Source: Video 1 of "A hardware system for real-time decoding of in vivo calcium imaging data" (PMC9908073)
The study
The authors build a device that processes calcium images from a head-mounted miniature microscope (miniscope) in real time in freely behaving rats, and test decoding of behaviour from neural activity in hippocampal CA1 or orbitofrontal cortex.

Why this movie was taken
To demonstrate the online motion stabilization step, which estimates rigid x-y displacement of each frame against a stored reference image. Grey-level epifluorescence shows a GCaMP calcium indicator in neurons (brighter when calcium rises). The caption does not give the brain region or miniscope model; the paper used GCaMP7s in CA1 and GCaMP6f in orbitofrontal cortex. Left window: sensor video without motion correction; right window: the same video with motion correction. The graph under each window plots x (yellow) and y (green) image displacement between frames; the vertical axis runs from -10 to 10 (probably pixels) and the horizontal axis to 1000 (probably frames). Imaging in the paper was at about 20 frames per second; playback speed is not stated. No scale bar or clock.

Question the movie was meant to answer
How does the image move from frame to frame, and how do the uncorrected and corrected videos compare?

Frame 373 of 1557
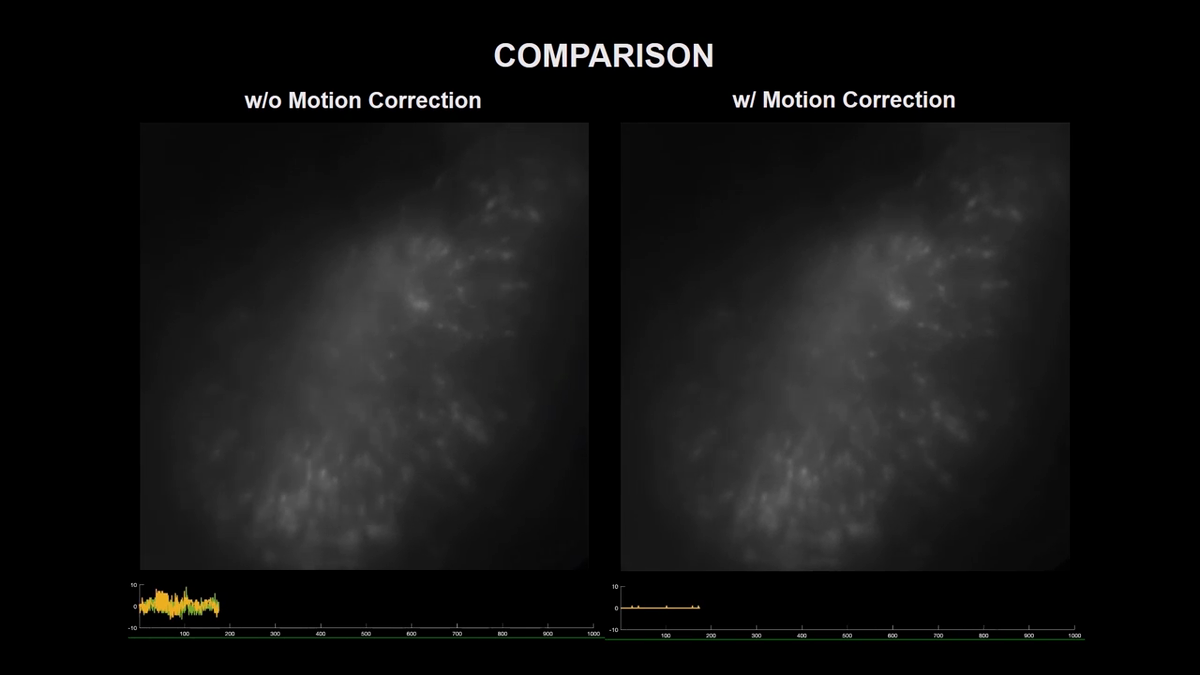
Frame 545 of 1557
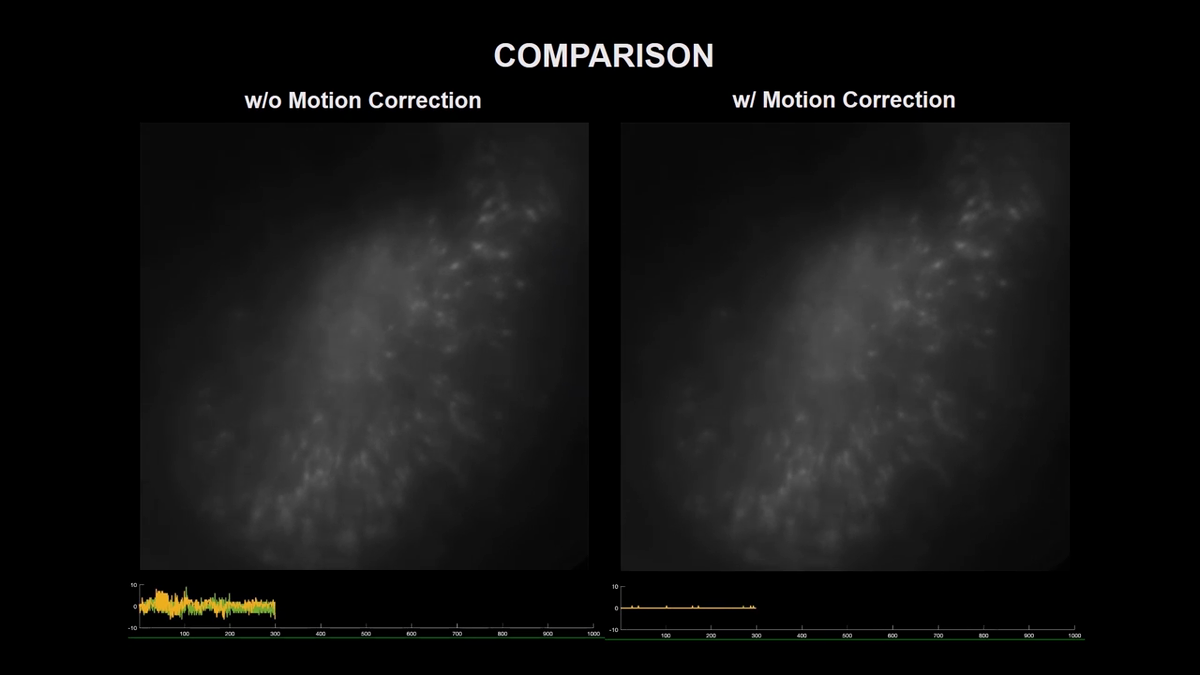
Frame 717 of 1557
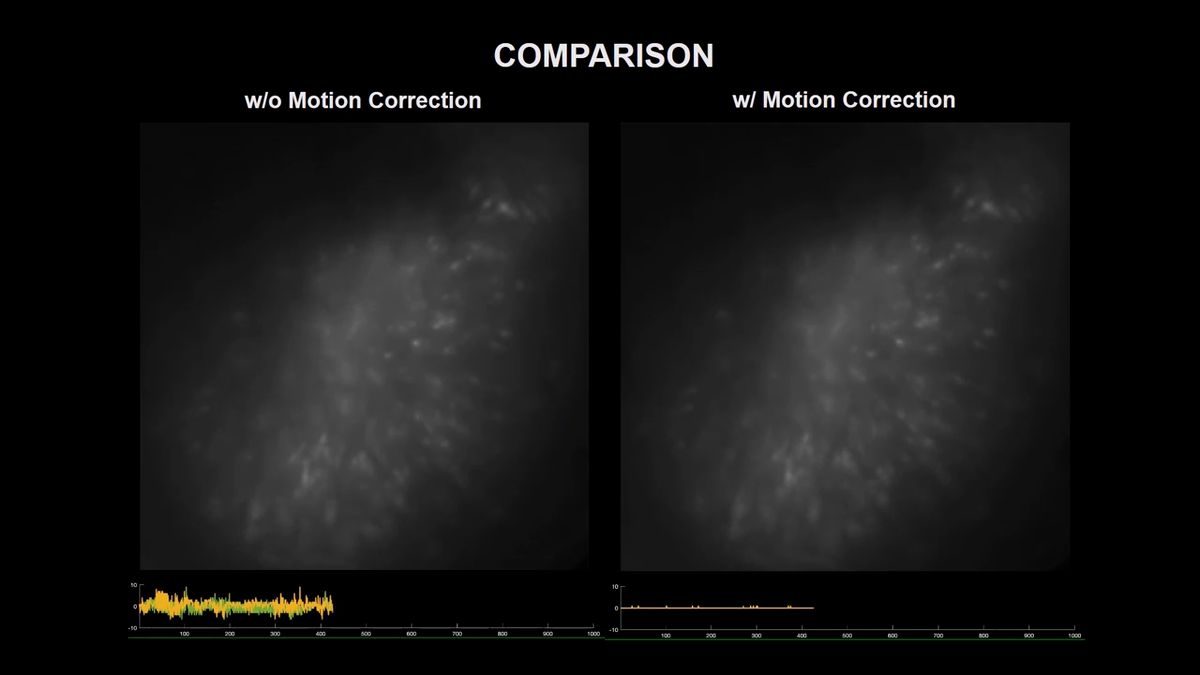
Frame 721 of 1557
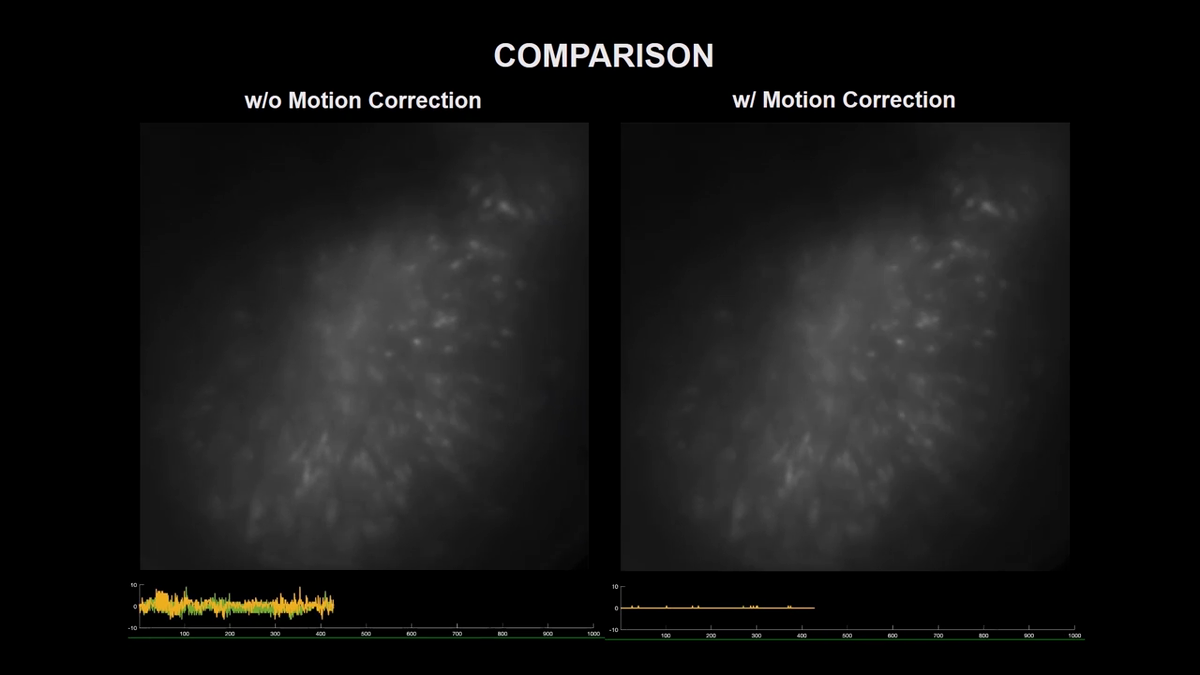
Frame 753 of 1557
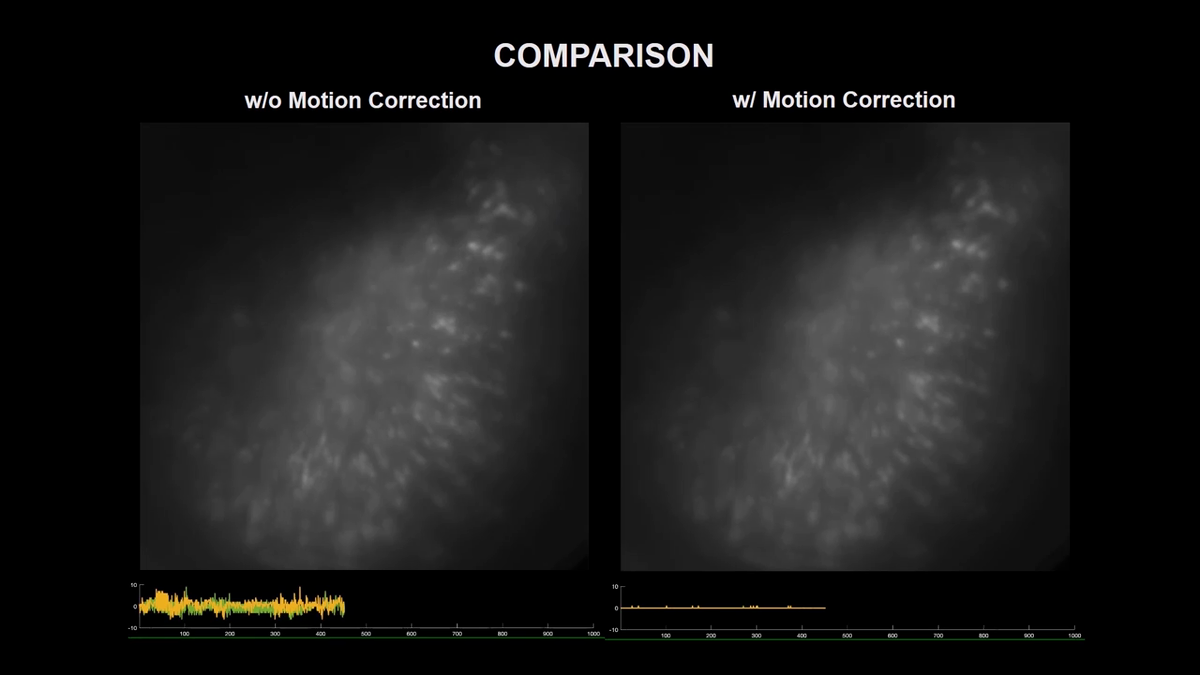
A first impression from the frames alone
Early bright landmarks appear to return at the same places near the end of the movie. Seen: a compact patch and a dense-end soma are both prominent from about frame 207 to 481. The soma is less prominent through the middle of the movie. It is prominent again at about 1305-1417, and the patch is prominent by 1453-1501. Both seem to lie at the same positions relative to their neighbours as before. The notes treat the late patch and soma as new events and do not link them to the early ones. Inference: either the same neurons were re-recruited tens of seconds later, as would happen if the rat repeated a place or behaviour, or the tissue drifted to another depth and came back. If depth returned, dim inactive neighbours should return too. If an ensemble was re-recruited, only the active cells should. Caveats: the patch location is also fairly bright at about 521 and 795-873, and early and late timing within the pair differs.

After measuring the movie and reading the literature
Same cells light up again half a minute later
In a rat brain movie, very probably of hippocampus, 23 of 206 measured cell-like spots light up together twice about half a minute apart; this would be ordinary if the rat came back to the same place, but the movie does not show where the rat was.

The decisive test, aligning the events to the rat's position, cannot be run: Video 1 shows no position. What follows is therefore a secure recurrence with an untested cause.

Two bright landmarks were said to return late in the movie. One of the two does so clearly. The soma fades after about frame 600, is dim from 730 to 1080, and brightens in place from about 1080, earlier than reported. The patch is also bright at 780-980 and 1130. The two hardly covary (r 0.24), and at the matched transitions the patch rises while the soma falls. Frame 1501 is a held image.

A different link is stronger. Frames 475-540 resemble 1420-1471, and the change at 464 resembles that at 1412 with r=0.65, against at most 0.37 elsewhere. Of 206 cell-like spots, 38 and 29 brighten, 23 in both. Compared with other transition pairs the overlap is the highest, though by a modest margin (4.9-fold against 3.9). The shared cells keep their onset order (rho about 0.8); seven other transitions show none. Over all 38 first-event cells the order is weaker, 0.40. This is one event pair in one movie.

Sparse brightening with fast rise favours calcium activity over image shift. Three results pull the other way. Quiet pixels also become more alike, so a small optical part remains possible. The first event needs over two seconds to half-decay, so cells must keep firing. The stretch one cycle earlier does not match.

Figure 2 prints this field as a MiniLFOV image, the scope used for CA1 in rats on a linear track. In Video 3, which displays position, similarity between far-apart frames falls from 0.34 to 0.02 with distance while the rat moves, although the position read there partly comes from the decoder. Place cells re-engaged about 31-35 s later are the likeliest account, about 75%. A rest-time, reward or run-start event is next.

The nearest opened paper is the source itself, whose figures and Video 3 show CA1 activity repeating lap by lap; the MiniLFOV paper shows the same. Only this unreported event pair is left over, an ordinary instance of a known phenomenon.

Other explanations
1. Synchronous population event or behaviour-linked response (rest-time replay, arousal, run start, reward): about 15%. For: tight onsets, long decay, track-end activity outside place coding is common in mouse CA1. Against: order kept with wider spread the second time. Not tested: no speed or LFP.
2. Depth drift and return as main cause: about 7%. For (counts against my reading): pixels of small activity range also become more alike, 0.20 versus null -0.08, SD 0.06, null maximum 0.13. Scattered light from active cells could do this; not separated. Against: abrupt onset, positive skew, order; ordinary sharpness, 2.21 and 2.18 in a 1.8-2.4 range.
3. Residual image shift: about 2%. Gradient, mean and Laplacian terms explain 18% and 10%; residuals still correlate 0.60. Against my reading: early and late windows differ by 0.15-0.75 px by region, and mean x movement shifts the same way at both events (-0.7 to 0.8; -1.3 to 0.7; within SD 1.2-2.0).
4. Repeated or spliced frames: about 1%. Matched frames are not identical (best r 0.87). Noise correlation 0.19-0.31 overlaps unmatched pairs (0.18-0.24), is slightly above them at late frames, and is below adjacent frames (0.28-0.43); compression weakens this test.

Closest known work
Nearest: PMC9908073 (source, passages opened): CA1 activity tuned to track position, stable between epochs, shown running through the population lap by lap in Video 3. Same phenomenon. Left over: only one unreported event pair in Video 1, 23 of 206 ROIs, without position; not a new biological result.
PMC10121160 (MiniLFOV, passages opened): rat CA1 place cells tuned to position and direction over repeated traversals, same scope. Different recordings.
PMC4749549 (passages opened): mouse CA1 ensembles on linear tracks; nearly half of transients are from non-place cells, mostly at rest or reward at track ends. A caution for our reading.
PMC12517686 (passages opened): synchronous CA1 ensembles within about 25 ms in mice during immobility and locomotion. Our spread is tenths of a second, at a resolution that could not see 25 ms.

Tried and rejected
Patch and soma as one recurring pair: rejected (r 0.24; opposite changes). Whole 207-460 epoch returning: only weak match. Quiet-pixel test: came out against a purely neural account, not decisive. Sharpness: uninformative. Onset order across all event-1 risers: weaker, rho 0.40. Spatial wave: onset unrelated to x or y (0.07, -0.20). Frames after 1471 discarded as frozen. One script failed partway and was completed in a check. Full-rate timing and CNMF-E demixing were not run (only every third compressed frame is available).

